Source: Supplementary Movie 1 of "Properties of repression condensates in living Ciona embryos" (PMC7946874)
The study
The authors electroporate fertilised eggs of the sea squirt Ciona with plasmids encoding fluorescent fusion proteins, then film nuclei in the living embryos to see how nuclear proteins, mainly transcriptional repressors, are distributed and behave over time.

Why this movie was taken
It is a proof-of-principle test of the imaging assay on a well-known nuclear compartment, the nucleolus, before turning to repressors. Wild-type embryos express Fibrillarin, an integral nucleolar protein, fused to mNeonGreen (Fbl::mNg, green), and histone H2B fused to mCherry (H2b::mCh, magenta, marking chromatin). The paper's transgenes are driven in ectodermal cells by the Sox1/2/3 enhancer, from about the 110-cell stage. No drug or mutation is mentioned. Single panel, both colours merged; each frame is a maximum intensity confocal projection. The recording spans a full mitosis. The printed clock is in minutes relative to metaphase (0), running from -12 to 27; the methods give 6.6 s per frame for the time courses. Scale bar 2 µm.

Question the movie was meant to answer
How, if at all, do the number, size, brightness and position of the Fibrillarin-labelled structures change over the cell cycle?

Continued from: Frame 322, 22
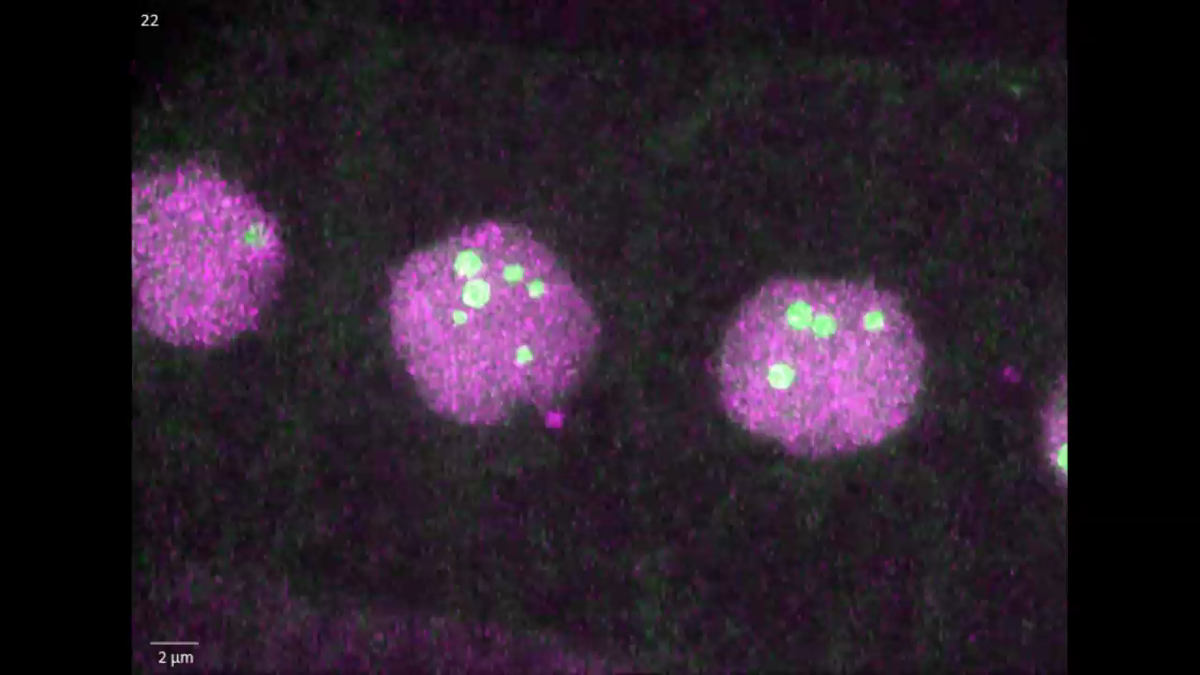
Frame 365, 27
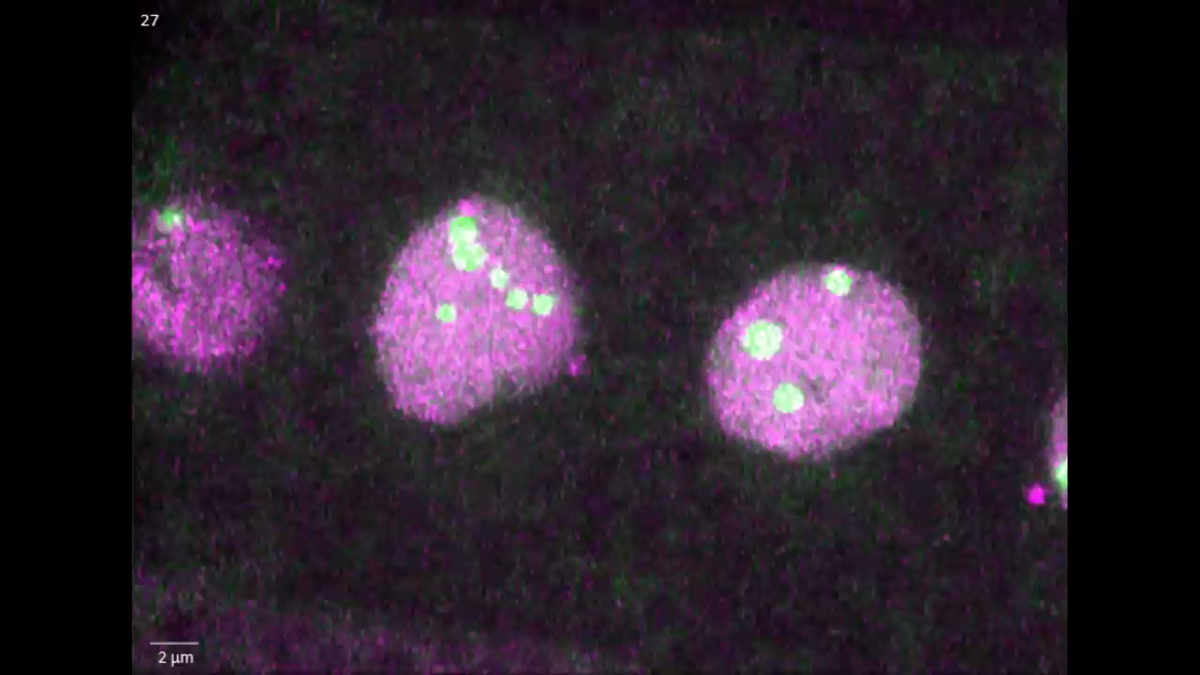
One daughter now shows the movie's clearest case of nucleolar fusion, so late growth comes from merging as well as Fibrillarin recruitment. In the daughter that began first, the edge pair, one member of which probably formed by the earlier merger, touches and becomes elongated by 23, then rounds into one body in well under a minute. That body stays single through 27, about 1.5 µm wide at first and 1.65 µm at the end, as the nucleus turns, so overlap in depth is unlikely. The count falls from four to three. Rapid rounding fits liquid-like coalescence driven by surface tension. Anchoring or a depth gap may have delayed this pair, but neither blocked it.

The sister keeps six bodies. Its leading pair separates to about 1.5 µm between 24 and 25, crowds with smaller bodies around 25-26, and ends touching but two-lobed; the small bodies part again. Contact alone therefore does not guarantee fusion.

Over the cycle, Fibrillarin bodies dissolve before metaphase, re-form as several small foci, then grow and sometimes merge.

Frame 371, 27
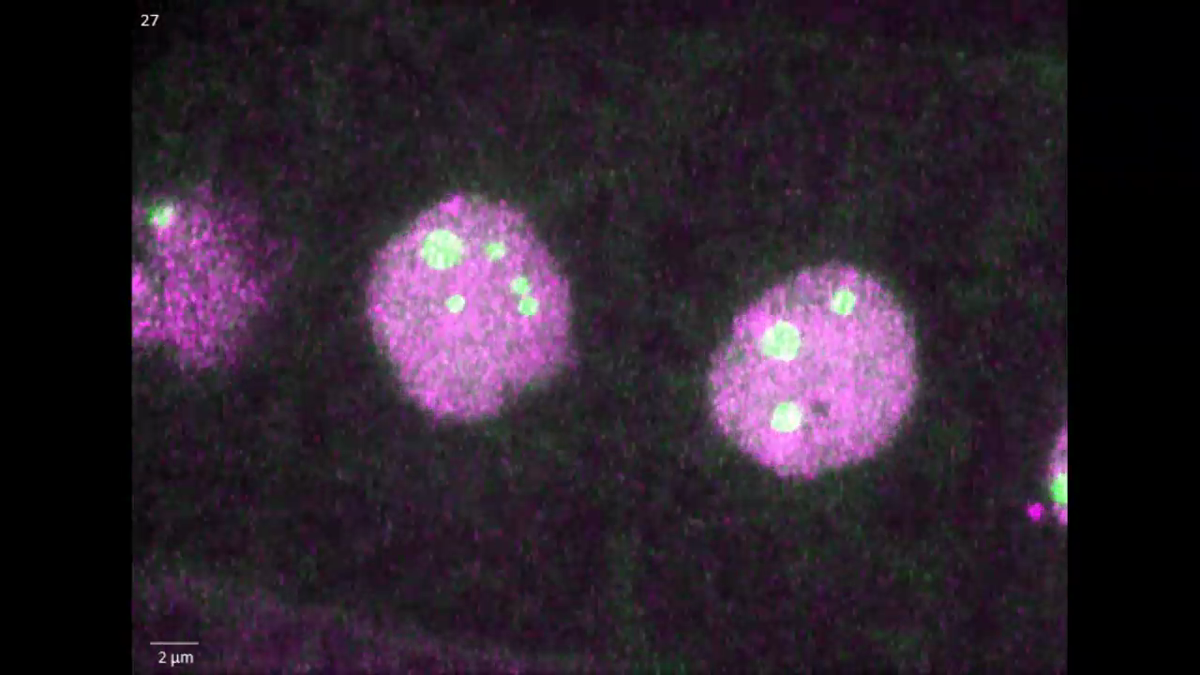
The sister daughter now fuses its leading nucleolar pair, so coalescence has reduced nucleolar number in both daughters. The touching, two-lobed pair shortens, then rounds within about 20 seconds into one body roughly 1.7 µm wide, and the count falls from six to five. Each lobe was about 1.2-1.3 µm across, so the product is too wide for one body simply hiding the other and roughly matches their pooled volume. Surface tension in a liquid-like Fibrillarin phase probably drives the rounding. The long contact I took as non-fusing was therefore a delay, perhaps from chromatin tethering or a remaining depth gap.

Two smaller bodies in this nucleus briefly appear as one, then separate again, so that was overlap or contact. The other daughter keeps its three bodies; a small H2B-poor, Fibrillarin-free gap beside one has an unknown identity. The excluded H2B fragment is no longer distinct, possibly hidden by its turning nucleus.

The nucleoli thus end fewer and larger through recruitment plus fusion.

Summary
Nucleoli concentrate Fibrillarin, an rRNA-processing protein, and their assembly probably depends on nascent rRNA. In late interphase (-12), the mother nucleus holds six separate bodies, with a large pair at its edge, plus a diffuse nuclear pool. As chromatin condenses (-7 to -3), the bodies fade largely in place; the last remnant goes between -3 and -2. The diffuse pool drains about a minute behind them while H2B still fills a rounded outline, as cytoplasmic signal rises. A scaffold weakened by mitotic kinases, followed by early envelope leakage as in chicken cells (PMC8823707), would explain this. No body or chromosome coat is visible at metaphase (0), in anaphase (2), or in the rounded daughter nuclei at 7.

Reassembly begins within chromatin at about 9 in one daughter and 12 in its sister, as each nucleus regains diffuse Fibrillarin, reaching five and six bodies. These foci intensify locally, probably through import and renewed RNA polymerase I activity. Two edge foci in the first daughter probably merge around 15. From 16 to 22 the bodies enlarge at constant number. Touching pairs then merge, around 23 in the first daughter and at about 27 in the second, leaving three and five. Rapid rounding fits liquid-like coalescence, although material properties were not measured.

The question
The movie answers this clearly for number, size and brightness, but partly for position. Number goes from six (-12) to none (after -3 until about 9), then five and six (14-16), four and six (16-22), and three and five (27). The bodies lose brightness with little shrinkage before metaphase. Afterward they return small and dim (9-13), then brighten and widen (22), the largest reaching about 1.7 µm after fusion (27), against about 1 µm in the mother. The brightest bodies saturate the display, so late brightening is a lower limit. Positions vary: some lie at the nuclear edge, others appear interior, and several shift as nuclei turn. Projection hides depth, and without rDNA labelling, inherited positions cannot be tested. This is one division.

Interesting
1. Sister nuclei rebuild nucleoli about three minutes apart, each when its diffuse Fibrillarin reaches a similar level. Import could therefore set the timing, and rDNA the sites: Ciona's three rDNA-bearing chromosomes (PMC6836712) predict six, as seen in the mother and one daughter. I am moderately sure of the delay, since the later nucleus may lie deeper. Test: full-stack imaging of many divisions with rDNA and polymerase I markers.

2. Each daughter builds larger individual bodies than the mother showed at -12, although its nucleus is smaller (about 8.5-9 versus 10-11 µm). By 27 diffuse nuclear Fibrillarin is more than twice the mother's level and H2B has also doubled, so accumulating reporter is likely to contribute, alongside fusion and perhaps rising rRNA synthesis. The size difference is fairly secure; its cause is not. Test: measure summed volumes across cycles, vary reporter dose, tag endogenous Fibrillarin and inhibit polymerase I.

3. H2B-positive fragments lag at 4; one stays outside a daughter nucleus, beside a notch at 22, without detectable Fibrillarin. It could be a micronucleus of late-resolving chromatin or electroporated plasmid; in mammalian cells transfected DNA is held in a separate cytoplasmic container (PMC10559310). Exclusion is fairly certain; identity is unknown. Test: plasmid and centromere FISH, lamin labelling, and comparison with mRNA-injected embryos.

